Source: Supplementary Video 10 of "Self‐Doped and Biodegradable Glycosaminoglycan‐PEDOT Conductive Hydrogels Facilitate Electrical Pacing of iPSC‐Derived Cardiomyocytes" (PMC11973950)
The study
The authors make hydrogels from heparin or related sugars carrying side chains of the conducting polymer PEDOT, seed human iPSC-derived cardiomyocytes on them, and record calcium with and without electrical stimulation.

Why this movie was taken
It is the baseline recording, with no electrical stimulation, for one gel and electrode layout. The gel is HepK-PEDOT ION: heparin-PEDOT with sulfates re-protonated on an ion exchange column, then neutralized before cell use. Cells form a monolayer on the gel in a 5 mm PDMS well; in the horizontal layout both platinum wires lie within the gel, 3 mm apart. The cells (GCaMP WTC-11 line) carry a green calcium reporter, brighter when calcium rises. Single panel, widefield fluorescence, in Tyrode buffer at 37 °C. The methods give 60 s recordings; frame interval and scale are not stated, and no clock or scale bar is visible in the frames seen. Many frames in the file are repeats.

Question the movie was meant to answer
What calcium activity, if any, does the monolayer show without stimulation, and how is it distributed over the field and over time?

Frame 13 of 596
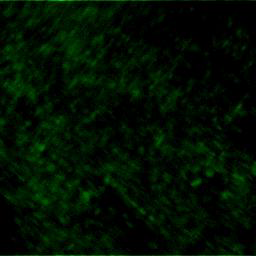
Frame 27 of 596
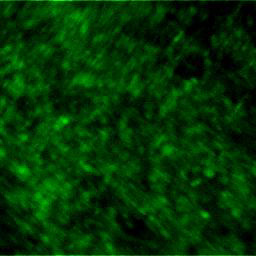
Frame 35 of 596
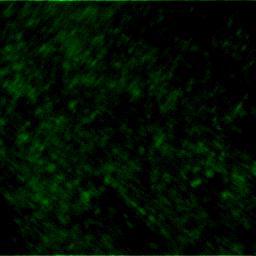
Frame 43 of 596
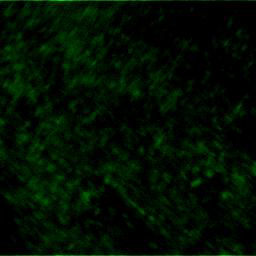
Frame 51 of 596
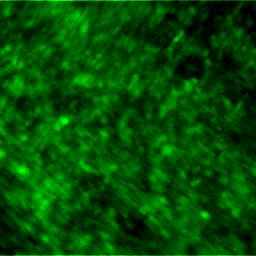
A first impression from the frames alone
A small cell inside the beating sheet oscillates on its own clock and changes speed twice. Frames and earlier notes: the cell flares about 60 times. It stands out against a resting sheet at 34, 177, 235, 285 and 587, and on the shared upstroke at 168 and 409. Spacing is 6-19 frames early on, 5-9 frames between about 177 and 389, then 7-16 frames. Flares fall at all phases of the shared beat, which neither resets nor stops them, and neighbours do not follow. Established: a well-coupled myocyte is normally captured or silenced by the tissue around it. Inference: this cell is electrically isolated or driven by a store oscillator. Its change of rate while the sheet only drifts smoothly suggests a mode change inside the cell. The cell type is unknown.

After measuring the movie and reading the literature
One tiny cell ignores the beating heart sheet
In a sheet of lab-grown human heart cells that beats as one about every 2.4 seconds, one tiny spot, probably a single cell, flashes with calcium two to four times as often on its own wandering schedule, and the same spot in a second recording also ignores the electrical pulses that drive the sheet.

What is missing comes first: voltage, a ryanodine or IP3-receptor blocker, and staining cannot be had from these files, so mechanism and cell type are untested. The test for two discrete rate changes came out against that part of the claim.

A heart-cell sheet beats as one because neighbours share current. This sheet does so every 23-25 frames. In Movie 9 pacing at 1 Hz gives a 10-frame grid, so the recording runs near 10 frames per second and the free beat is about 25 per minute, in line with Figure 4g.

One compact spot does not follow. It flares 66 times, where the same detector finds a median of 22 at 288 random spots and never more than 31. Its flares fall at all phases of the shared beat; none of 233 random spots is as unlocked. The test would usually detect locking of a fifth of flares, but only half the time a tenth. Neighbours do not respond.

Movie 9 shows the same field. With the spot masked out, its surroundings register at exactly the spot's own shift. Under 4.5 V pulses the sheet follows, sometimes every second pulse, while the spot flashes 78 times at 1.3 Hz, locked to neither sheet nor pulses, in early, middle and late parts alike.

The mean interval falls from 11.7 to 6.6 frames near frame 177 and returns to 11.0 near 389. A smooth curve fits as well, and slow random drift imitates the two steps in 15% of simulations. The rate wanders; switching is unproven.

Two measurements pull against full independence: intervals crossing a sheet beat were slightly longer in Movie 10 (p=0.038), though not in Movie 9, and flares were smaller over a bright sheet in Movie 9, though not in Movie 10.

The ordinary explanation is a small uncoupled, spontaneously active cardiomyocyte. Isolated stem-cell cardiomyocytes beat at widely scattered intervals, often faster than clusters (PMC8178324). Failure to be captured does not prove a store clock, because pulses were near threshold even for the sheet; a store oscillator remains the main rival.

None of four other baselines holds a comparable flasher, although injected copies were found every time, with less certainty for Movie 6. So this is one spot in one sheet. The paper does not report it in what I read. Independent rhythms within cardiac tissue are known (PMC9780451). I class it as a new case of a known kind, and a reminder that a sheet-average pacing threshold need not describe every cell.

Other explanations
1. Store-driven oscillator (RyR or IP3), not dependent on membrane excitation, in a myocyte or another cell: about 20%. For: not captured by pulses, rate wanders. Against: flares of about 0.35 s at up to 2 Hz suit a myocyte better; other spots in the field show slow, rare events of 2-4 s (y=148,x=87; y=137,x=24) that look more like this class. Not decidable without a blocker or voltage.

2. Weak coupling to the sheet: about 5%. For: intervals containing a sheet upstroke are longer in Movie 10 (normalised difference 0.17, p=0.038), and the uncorrected late third-harmonic p=0.007. Against: absent in Movie 9 (0.04, p=0.59), no overall lock.

3. Artefact (motion, subtraction, compression, splicing): under 1%. Random spots under the same analysis count about one flare per sheet beat and stay locked.

4. Constant rate with missed flares: under 2%. Six of eight long gaps are flat, and early intervals stretch gradually rather than doubling (8, 9, 12, 13, 15, 14, 19).

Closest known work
Nearest opened: PMC8178324 (passages). Isolated mouse and hES cardiomyocytes beat with widely scattered intervals, and clusters are slower than most isolated cells. Same: fast irregular single-cell rhythm beside a slower collective one. Differs: cells were separated on purpose and contraction was measured. What is left as new: one spot keeping such a rhythm inside a beating, then paced, sheet.

PMC9780451 (passages): a modelling paper that cites sinoatrial node imaging in which cells fire at different rates and rhythms. Same: independent rhythms in one tissue. Differs: native pacemaker tissue with weak coupling, not an iPSC sheet.

PMC4710702 (passages): regional calcium synchronization in iPSC-cardiomyocyte clusters by grid regions. Same: incomplete synchrony. Differs: no single cell on its own clock in the passages read.

PMC5059139 (abstract only): asynchronous single-cell calcium oscillations before the first heartbeat; precedes beating.

PMC12900431 (abstract only): phase resetting of iPSC-cardiomyocyte spheroids; the coupled case.

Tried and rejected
Locking at harmonics 1-3 and 1-4: nothing after correction. Resetting by the sheet: Movie 10 p=0.038, Movie 9 p=0.59. Two discrete mode changes: not separable from slow drift. Anticorrelation with the bright spot at y=174, x=208, whose intervals were longest (48-64 frames) while this one was fastest: 14 events in one movie, not claimed. That bright spot as a positive control for capture in Movie 9: five of 12 onsets lie at stimulus phase 0.84-0.90, but the whole set does not lock (R=0.21, p about 0.59), so it does not serve. Other baselines: 11 strongest residual spots viewed in Movies 2, 4, 12; most follow the sheet with a different shape or delay; Movie 12 has one spot with a single extra flare (141,169) and one that skips beats (170,174). Movie 6 was decoded at every 4th frame and has no strong spot; the injection there used flares spaced in decoded frames, so a flasher as fast in real time as this one is less well tested.

